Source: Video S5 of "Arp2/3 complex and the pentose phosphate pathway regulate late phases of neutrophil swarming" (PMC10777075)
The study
The authors adapt a swarming-on-a-chip platform, in which neutrophils meet printed spots of heat-killed Staphylococcus aureus particles on thin glass, for live confocal microscopy, and use chemical inhibitors to test what selected cell components do in crowding neutrophils.

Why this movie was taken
It tests the Arp2/3 complex, which is needed for branched actin networks. The cells are primary mouse bone marrow neutrophils expressing membrane-tagged GFP (white, cell membranes), with nuclei stained by Hoechst (cyan). After a title card there are two panels: left, Control (vehicle, DMSO, in the matching figure); right, CK-666, an Arp2/3 inhibitor (100 µM, added 20 min before the start). The bacterial particles are not listed among the colours shown. Confocal microscopy, 0.13 frames/min (about 7.7 min apart); the printed clock is in h:min and reads 5:01 at the end. Scale bar 30 µm.

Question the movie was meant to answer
Does inhibiting the Arp2/3 complex change the number, arrangement or appearance of neutrophils at the particle spot over several hours, compared with control?

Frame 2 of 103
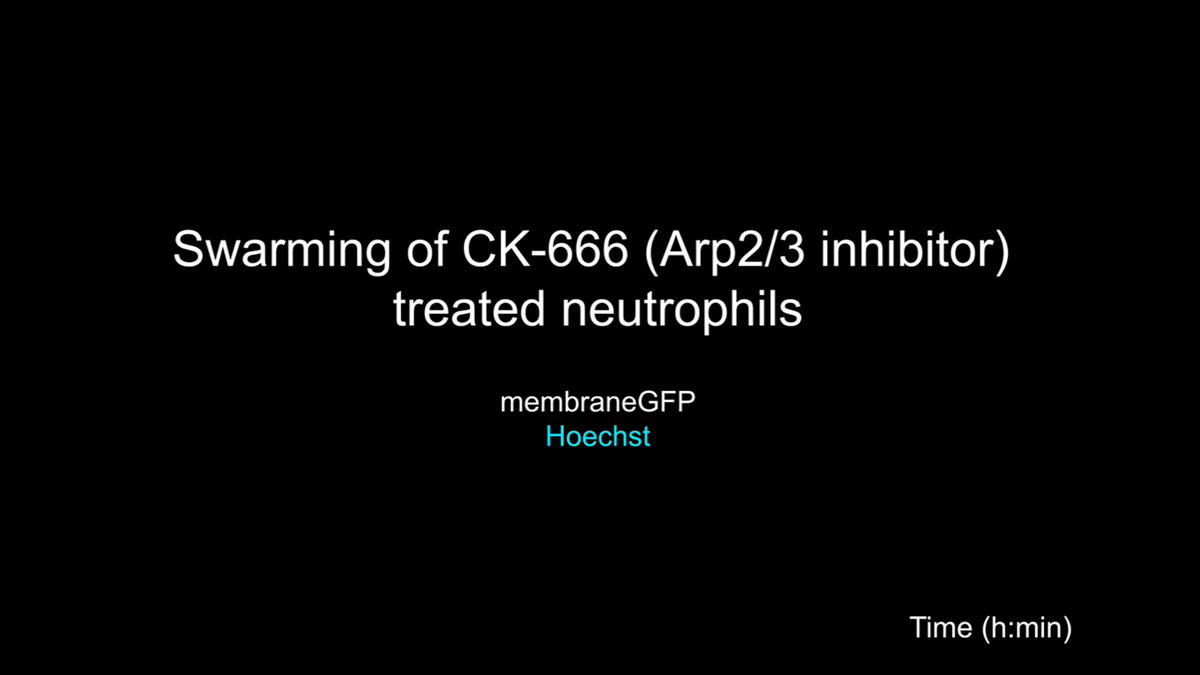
Mouse neutrophils are about to meet a fixed spot of heat-killed *S. aureus* particles, a target that none of them can clear alone. In other work, the first neutrophils to touch such a target engulf particles and release attractants, notably the lipid LTB4, which recruit more neutrophils in a self-amplifying loop until a dense cluster, the swarm, covers the spot. Each cell crawls by polymerising actin at its front, where the Arp2/3 complex nucleates branches that spread into a broad lamellipodium, while myosin II contracts the rear. Branched actin also helps build phagocytic cups and may help cells push against neighbours and hold their shape in a crowd.

CK-666 holds Arp2/3 in its inactive state, leaving linear, formin-built actin and contractility largely available. The experiment therefore asks which step needs branched networks: arrival, packing, or keeping cells intact once crowded. Membrane GFP will report cell outlines and protrusions, and Hoechst the lobed nuclei, so cell number and nuclear shape can be followed.

No cells are visible yet: this is the title card, naming the inhibitor and the two markers, so it says nothing about the neutrophils' state. Treated cells will already have had 20 minutes of drug when filming starts.

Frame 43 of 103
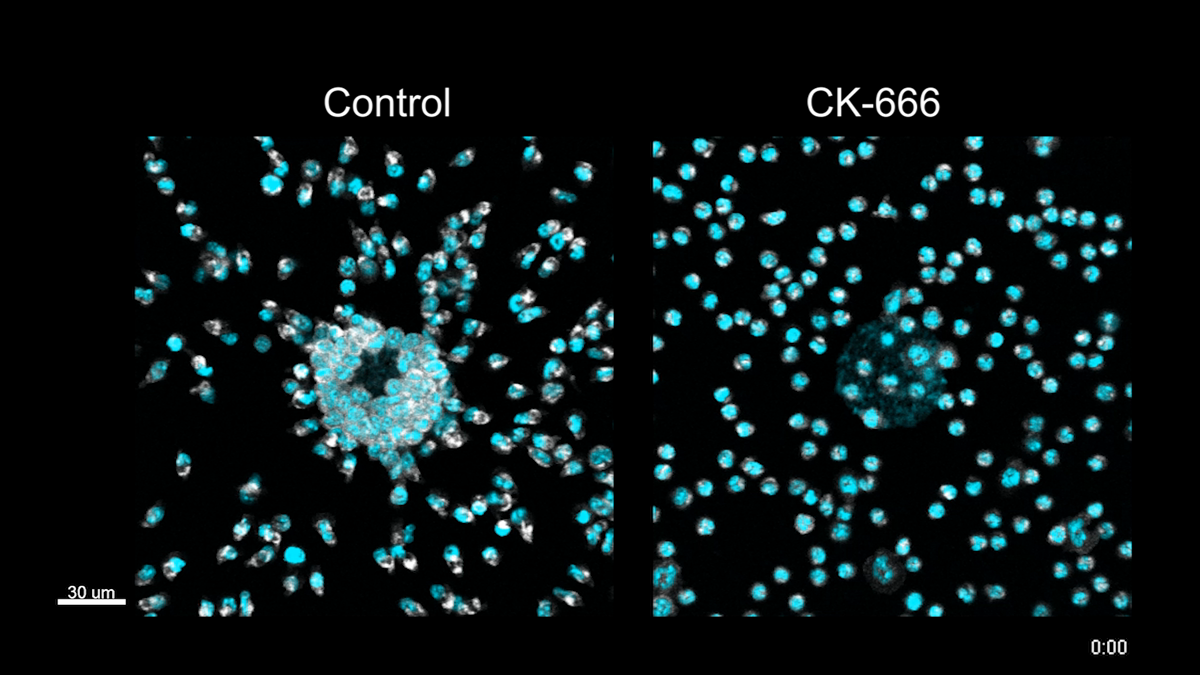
Control neutrophils are already swarming when the clock reads 0:00, so recruitment began before the first image. Dozens are packed in a thick collar around the spot, their membranes pressed together, with part of its centre still uncovered. Most of those nearby are polarised: the nucleus lies toward the cluster and a membrane-rich, tapered end, probably the uropod, points away, as expected of cells crawling inward up an attractant gradient.

CK-666 cells are abundant but mostly round, unpolarised and scattered, with only about ten on a target roughly 50 µm wide. The supply of cells is therefore not limiting; without branched actin they probably cannot build a leading lamellipodium to polarise and crawl. Weaker attractant relay from the few cells in contact could add to this, as could off-target effects at 100 µM. Weak Hoechst signal, probably bacterial DNA, marks the largely bare target. One time point cannot separate delayed from blocked arrival.

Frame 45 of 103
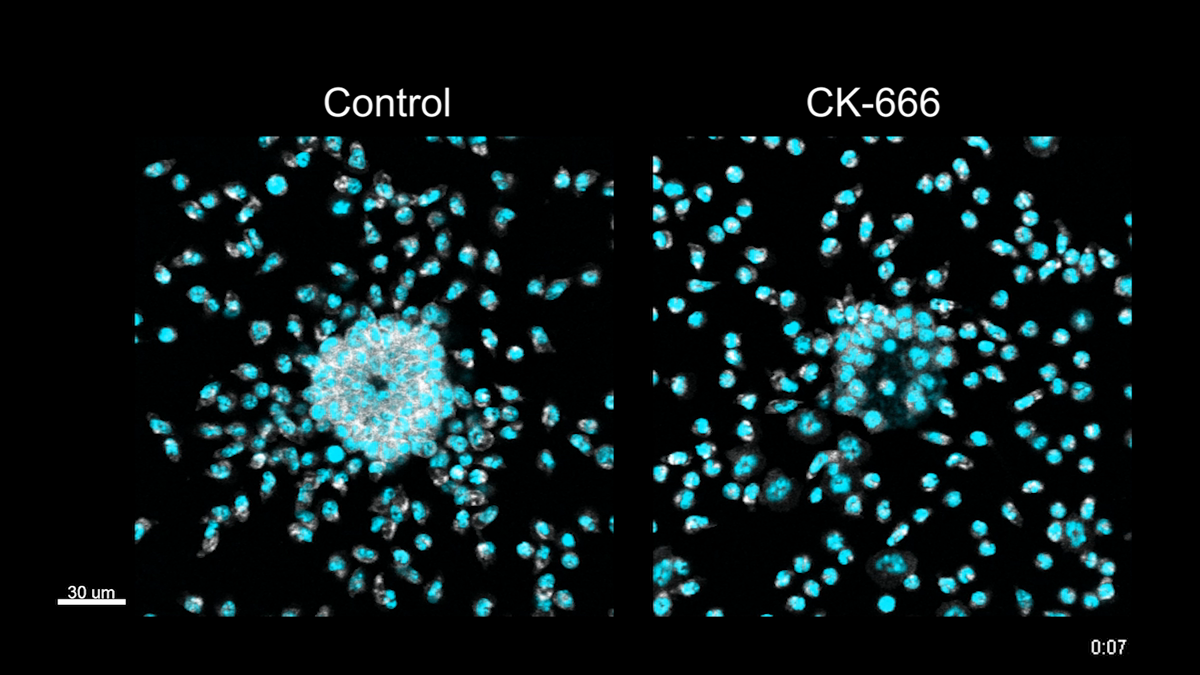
Arp2/3 inhibition has not blocked recruitment. Within one imaging interval, CK-666 neutrophils go from about ten to roughly three dozen over the spot, and some nearby cells are now elongated with tapered ends. This corrects my earlier suggestion that they cannot polarise and crawl. Other work leaves room for both outcomes: neutrophil-like cells lacking Arp2 lose polarity on open surfaces but regain it when confined (PMC6805013), and neutrophils from ARPC1B-deficient patients chemotax and crawl poorly (PMC8202084). Here linear actin, myosin contraction or incomplete inhibition may be enough for arrival. Sudden accumulation fits the attractant relay starting late, but the delay could also reflect when the cells settled, since the two wells need not be at the same stage.

Control cells have nearly closed the central gap, forming a rounder, compact swarm, while surrounding cells still crowd around it. CK-666 cells cover the target patchily, with gaps and less pressed membranes. That could mean weaker packing, or simply an earlier stage of filling. Several treated cells beside the target have already flattened, with broad thin skirts around enlarged nuclei, so spreading does not need branched actin here.

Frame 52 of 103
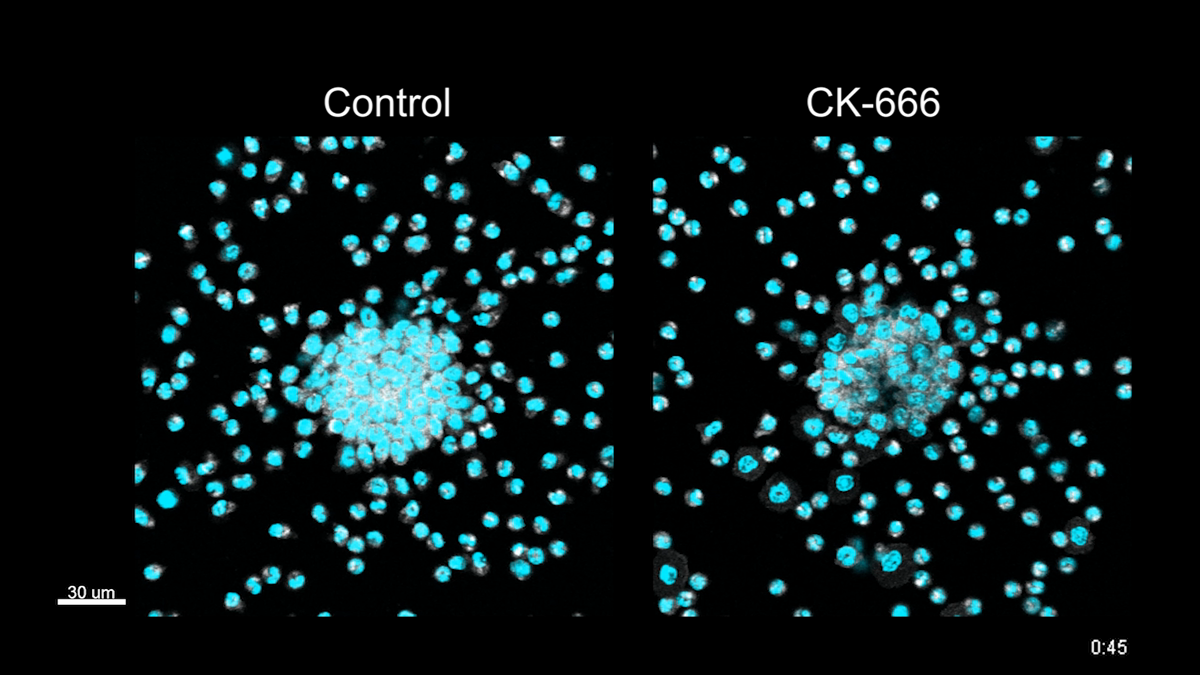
Both swarms pass from rapid recruitment to a slower, settled phase. Control neutrophils close the last central gap by 0:14, and the cluster then grows little. CK-666 cells first complete a ring around the target, then fill most of its middle by 0:37 to 0:45, with membranes now pressed together. Much of the earlier patchiness was therefore an earlier stage of filling, although the treated swarm remains less densely packed. Its nuclei also look larger and more unevenly stained than control nuclei, perhaps because these cells are flatter or their chromatin is starting to loosen.

Outside both clusters, neutrophils have mostly lost their tapered ends and rounded up. The directional signal has probably faded, or cells have become desensitised to it, as receptor desensitisation limits swarms in other work; this does not require Arp2/3.

Only in the CK-666 field do several cells near the swarm stay spread and nearly stationary, with thin membrane skirts. Some have ring-like nuclei, so they are probably flattened neutrophils, though monocytes are possible.

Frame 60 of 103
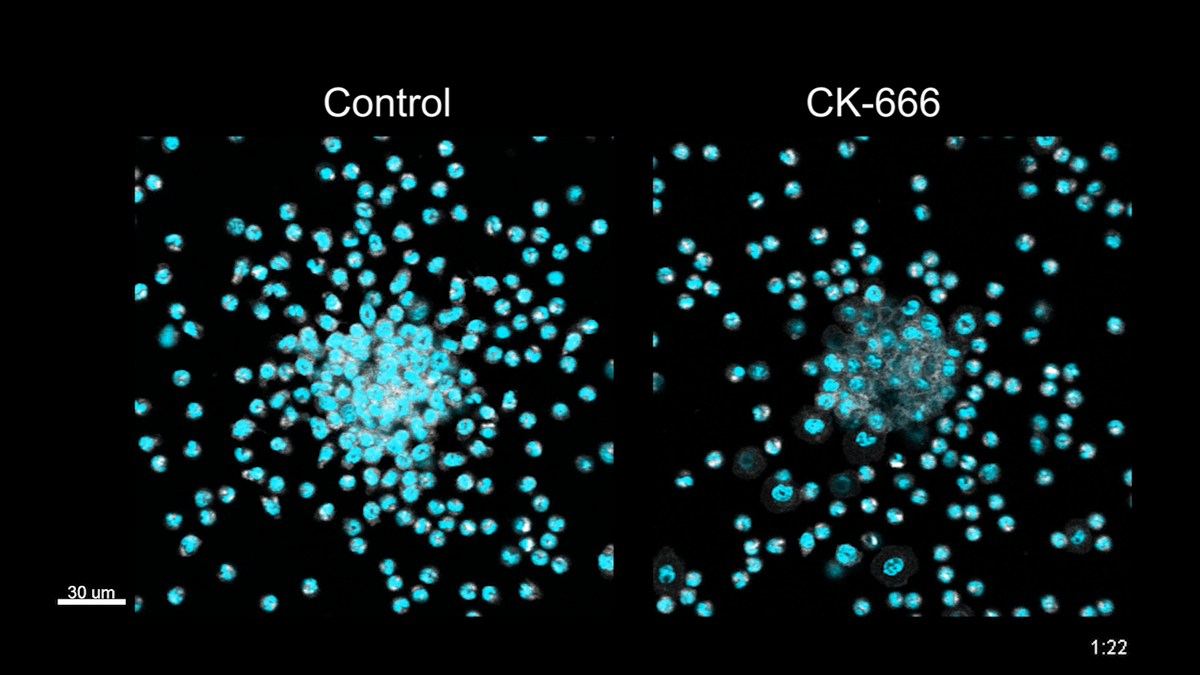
The control swarm is loosening while the CK-666 swarm keeps its footprint but loses clear nuclei. From about 1:00, control neutrophils separate at the edge and gaps open inside the cluster, leaving a smaller dense core in a halo of individual cells. Their nuclei stay bright and compact, so this looks like intact cells rearranging, probably as attractant wanes and contacts relax. Several nearby control cells still have short tapered membrane ends, so my earlier statement that cells outside both clusters had mostly rounded up was too strong for control.

CK-666 neutrophils outside the swarm stay mostly round, and many sit close to it without visibly adding to it. Inside, the membranes now form a hazy mesh with fewer, dimmer nuclei, most clearly at 1:22. Cells may be flattening, swelling or beginning to die without branched actin to support their cortex. Some cells outside also dim at 1:22, so a focus shift could contribute; later frames must show whether the loss persists.

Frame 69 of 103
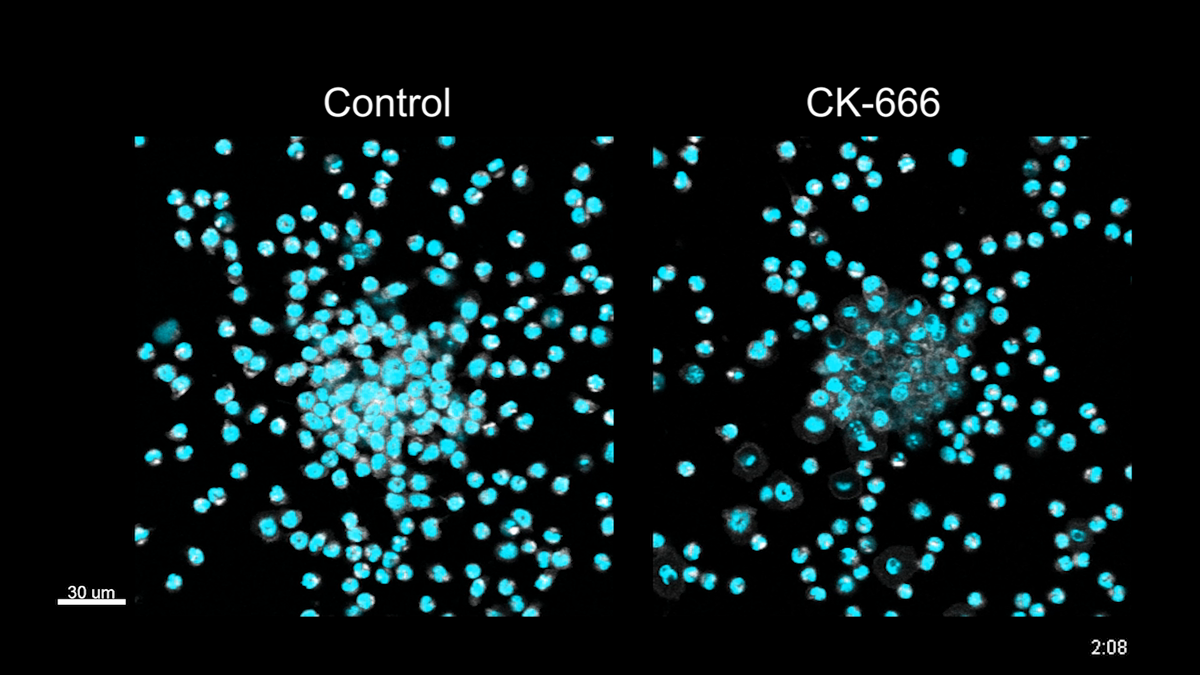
Control neutrophils keep exchanging places as their swarm gradually loosens, while the CK-666 swarm stays in place as its cells deteriorate. In control, gaps inside the cluster open and close, and cells change neighbours between images. The area of pressed membranes falls from about 1,900 µm² at 1:22 to 1,100 µm² at 2:00 and recovers only to about 1,500 µm² at 2:08, so partial regathering is laid over a net loosening. Nuclei remain bright and compact, and many nearby cells keep short tapered ends, suggesting intact cells still moving against one another.

The CK-666 swarm keeps its hazy membrane mesh, and its dim, uneven nuclei persist while nuclei just outside are bright at 2:08, so focus alone does not explain the loss. Spread cells beside it now change in the same direction: two have become thin-walled, with nuclei of only 15 to 20 µm², compared with more than 55 µm² at 0:22. Shrunken nuclei in thinning cells suggest swelling or lytic death more than chromatin decondensation, perhaps because a cortex without branched actin copes poorly, but no viability marker tests this. Round cells outside still change position, by crawling or drift, without refilling the swarm.

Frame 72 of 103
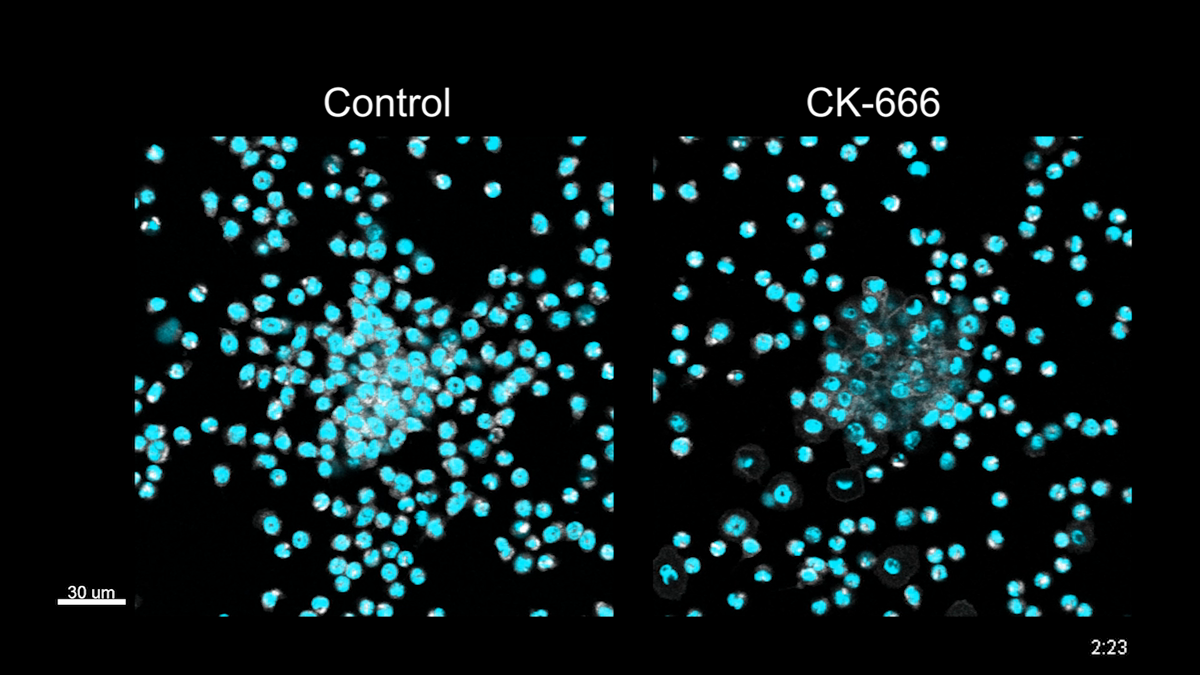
Control neutrophils keep remodelling their swarm, whereas cells in the CK-666 swarm barely move. The broad control cluster opens gaps by 2:15, and by 2:23 it has an elongated core of pressed membranes, with looser cells on both sides. One large nucleus near the centre holds its place while most neighbours rearrange, so a few cells may be anchored on particles as motile ones shuffle around them. Nuclei stay bright, supporting fluctuation rather than loss of cells.

In the treated swarm, many individual nuclei and the spread cells beside it can be recognised at nearly the same positions for 15 minutes, within the same hazy mesh. This persistence argues against continual exchange. These cells are probably strongly adherent, unable to push past one another without branched actin, or already dying; no marker here separates these. Round cells outside still shift, and a few now lie against the edge, but the interior does not refill.

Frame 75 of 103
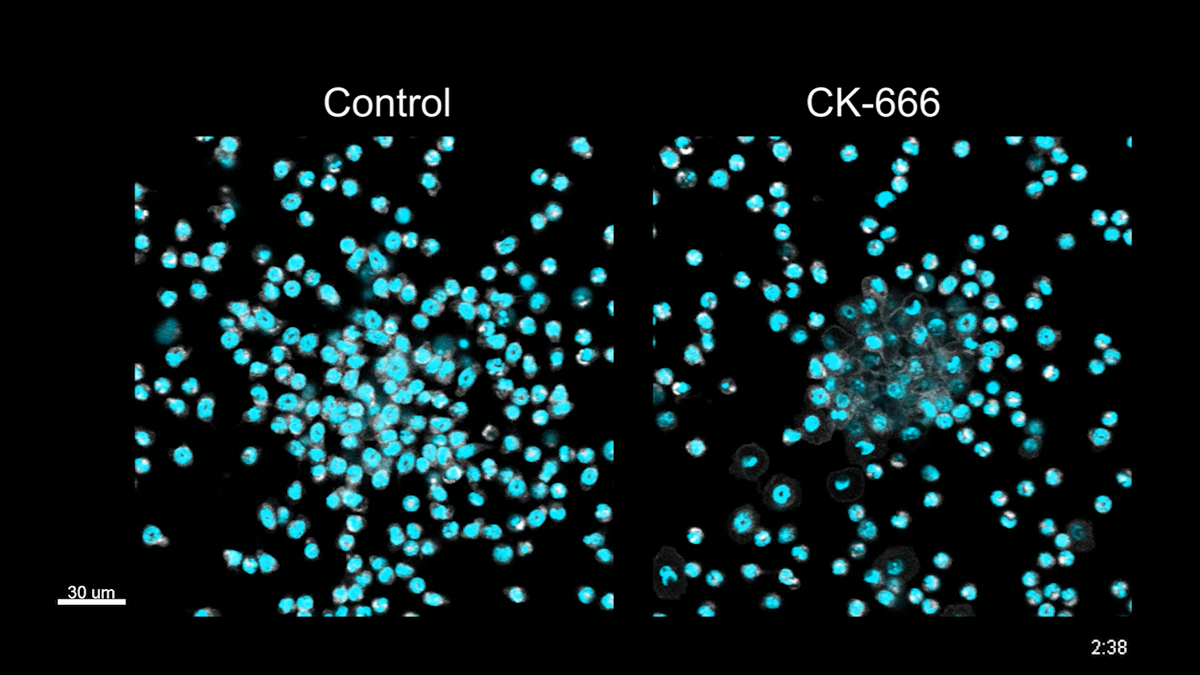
Control neutrophils loosen their swarm again, and quickly: the pressed core of 2:23 has broken into small groups by 2:30, and by 2:38 its cells are spread through a broad, gapped cluster. Because so many neighbours separate within one interval and nuclei stay compact, contacts are probably weak and reversible, with cells pulling past one another by actin-driven crawling. The large-nucleus cell stays put, and once neighbours draw back at 2:30 it shows a broad membrane apron. That supports an anchored, well-spread cell, perhaps a particle-laden neutrophil or a monocyte/macrophage. A rare cluster of small round Hoechst bodies at the swarm's side could be one apoptotic nucleus, so control cells are not necessarily all intact.

The CK-666 swarm keeps its outline, hazy membrane mesh and many of its nuclei in place, as do the spread cells beside it. Round cells still shift and line its edge, so cells at the target are held more firmly than those outside. Adhesion, jamming and death remain possible reasons.

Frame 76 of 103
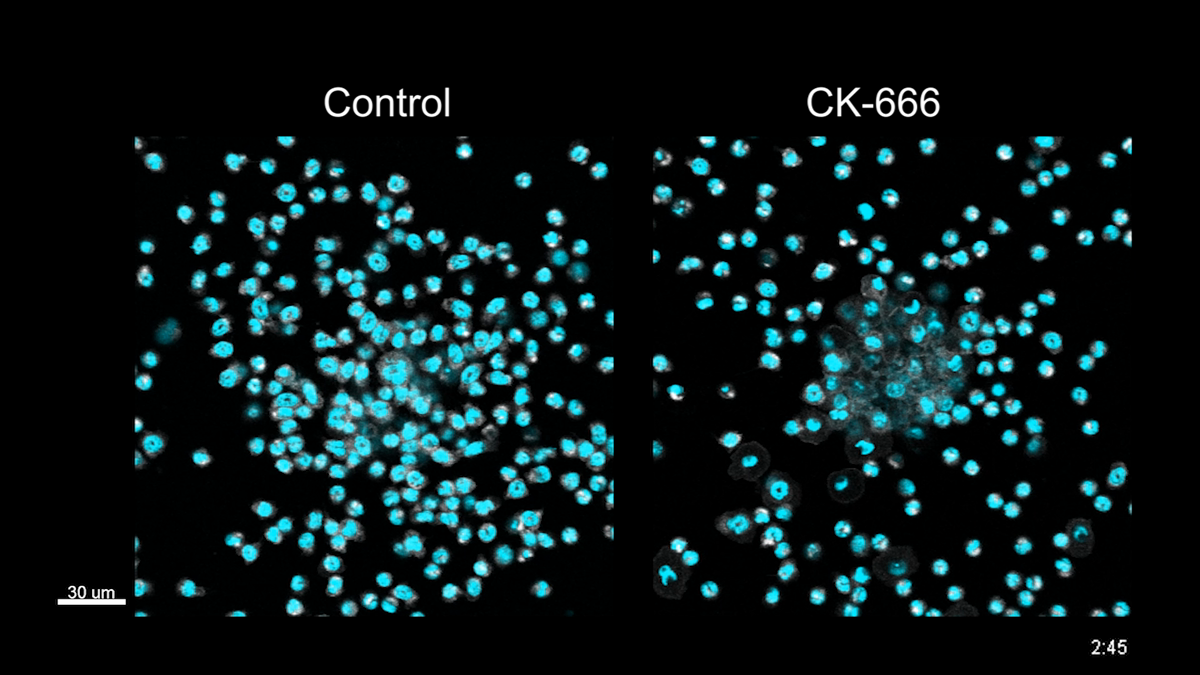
Control neutrophils spread out further, so the loosening that began at 2:30 has now lasted three images. By 2:45 the cluster has no pressed core: single cells and small groups sit apart across a wide area, with open gaps even beside the central cell. Nuclei stay bright and compact and many cells keep lopsided membrane ends, so this is probably intact cells crawling apart as attraction weakens, not death. Since cells have partly regathered before, it need not be final dispersal. The anchored cell remains, with a broad, grainy membrane apron around an irregular, clumped Hoechst mass. It could be a phagocyte that has engulfed other material, or overlapping cells.

The CK-666 swarm does not disperse: its dim interior nuclei and spread neighbours stay in place while round cells outside shift. It does thin, however. The bright, pressed membranes of 0:45 have given way to sparse, rim-like outlines, and visible cell material covers less of the target, although free cells keep their membrane signal. Treated cells are therefore probably flattening, swelling or failing where they stand, rather than leaving; jamming and adhesion could both hold them there.

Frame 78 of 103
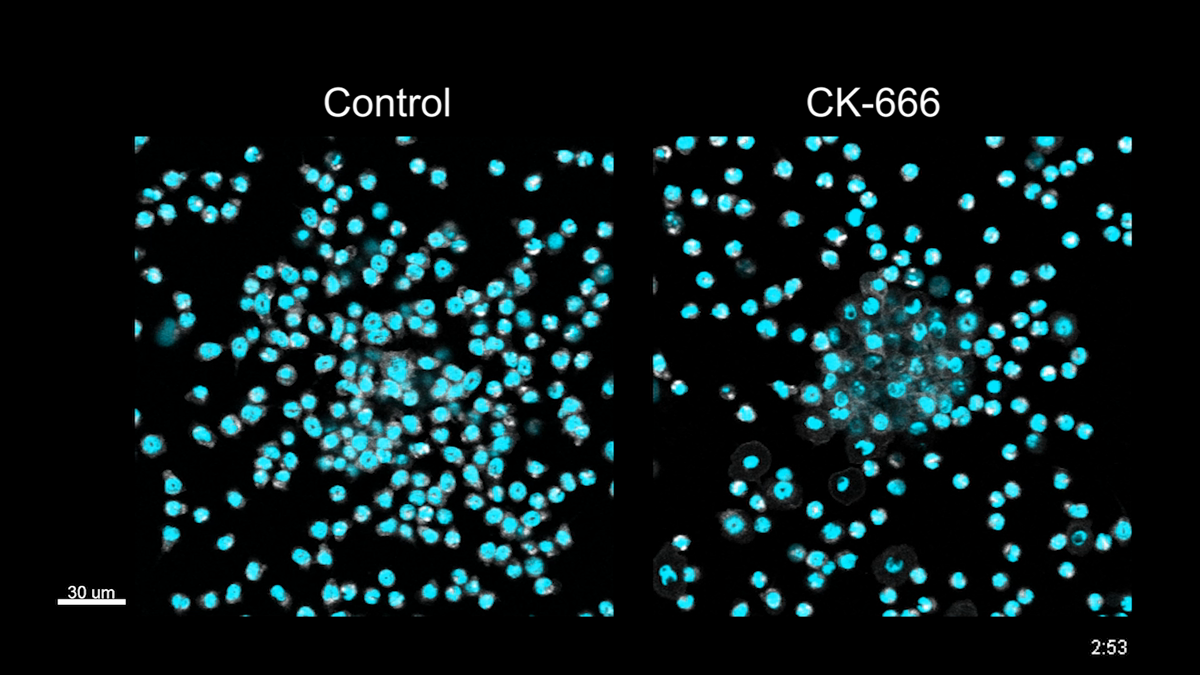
Control neutrophils begin to regroup, but only locally. By 2:53 about 15 to 20 cells have pressed into a knot beside the anchored cell, where they were looser at 2:45, while most others stay dispersed in small groups with open gaps. This supports reversible contacts rather than simple departure. The knot lies to one side of the anchored cell, so that cell is probably not the only focus; exposed particles or a dying neighbour could be renewing attractant there, though chance contact among crowded motile cells is also possible. Nuclei stay compact, many of them ring-shaped, which is normal for mouse neutrophils.

The CK-666 swarm keeps its outline and spread neighbours, but more nuclei stand out inside its membrane mesh than at 2:45. Nuclei outside brighten as well, so this change is probably focal depth, not recovery; the swarm still shows far less bright nuclear area than at 0:45. A visible nucleus does not prove a living cell either: some of the thin-walled cells beside the swarm contain small but bright nuclei. Adhesion, jamming and cell death therefore all remain possible reasons for the lack of movement.

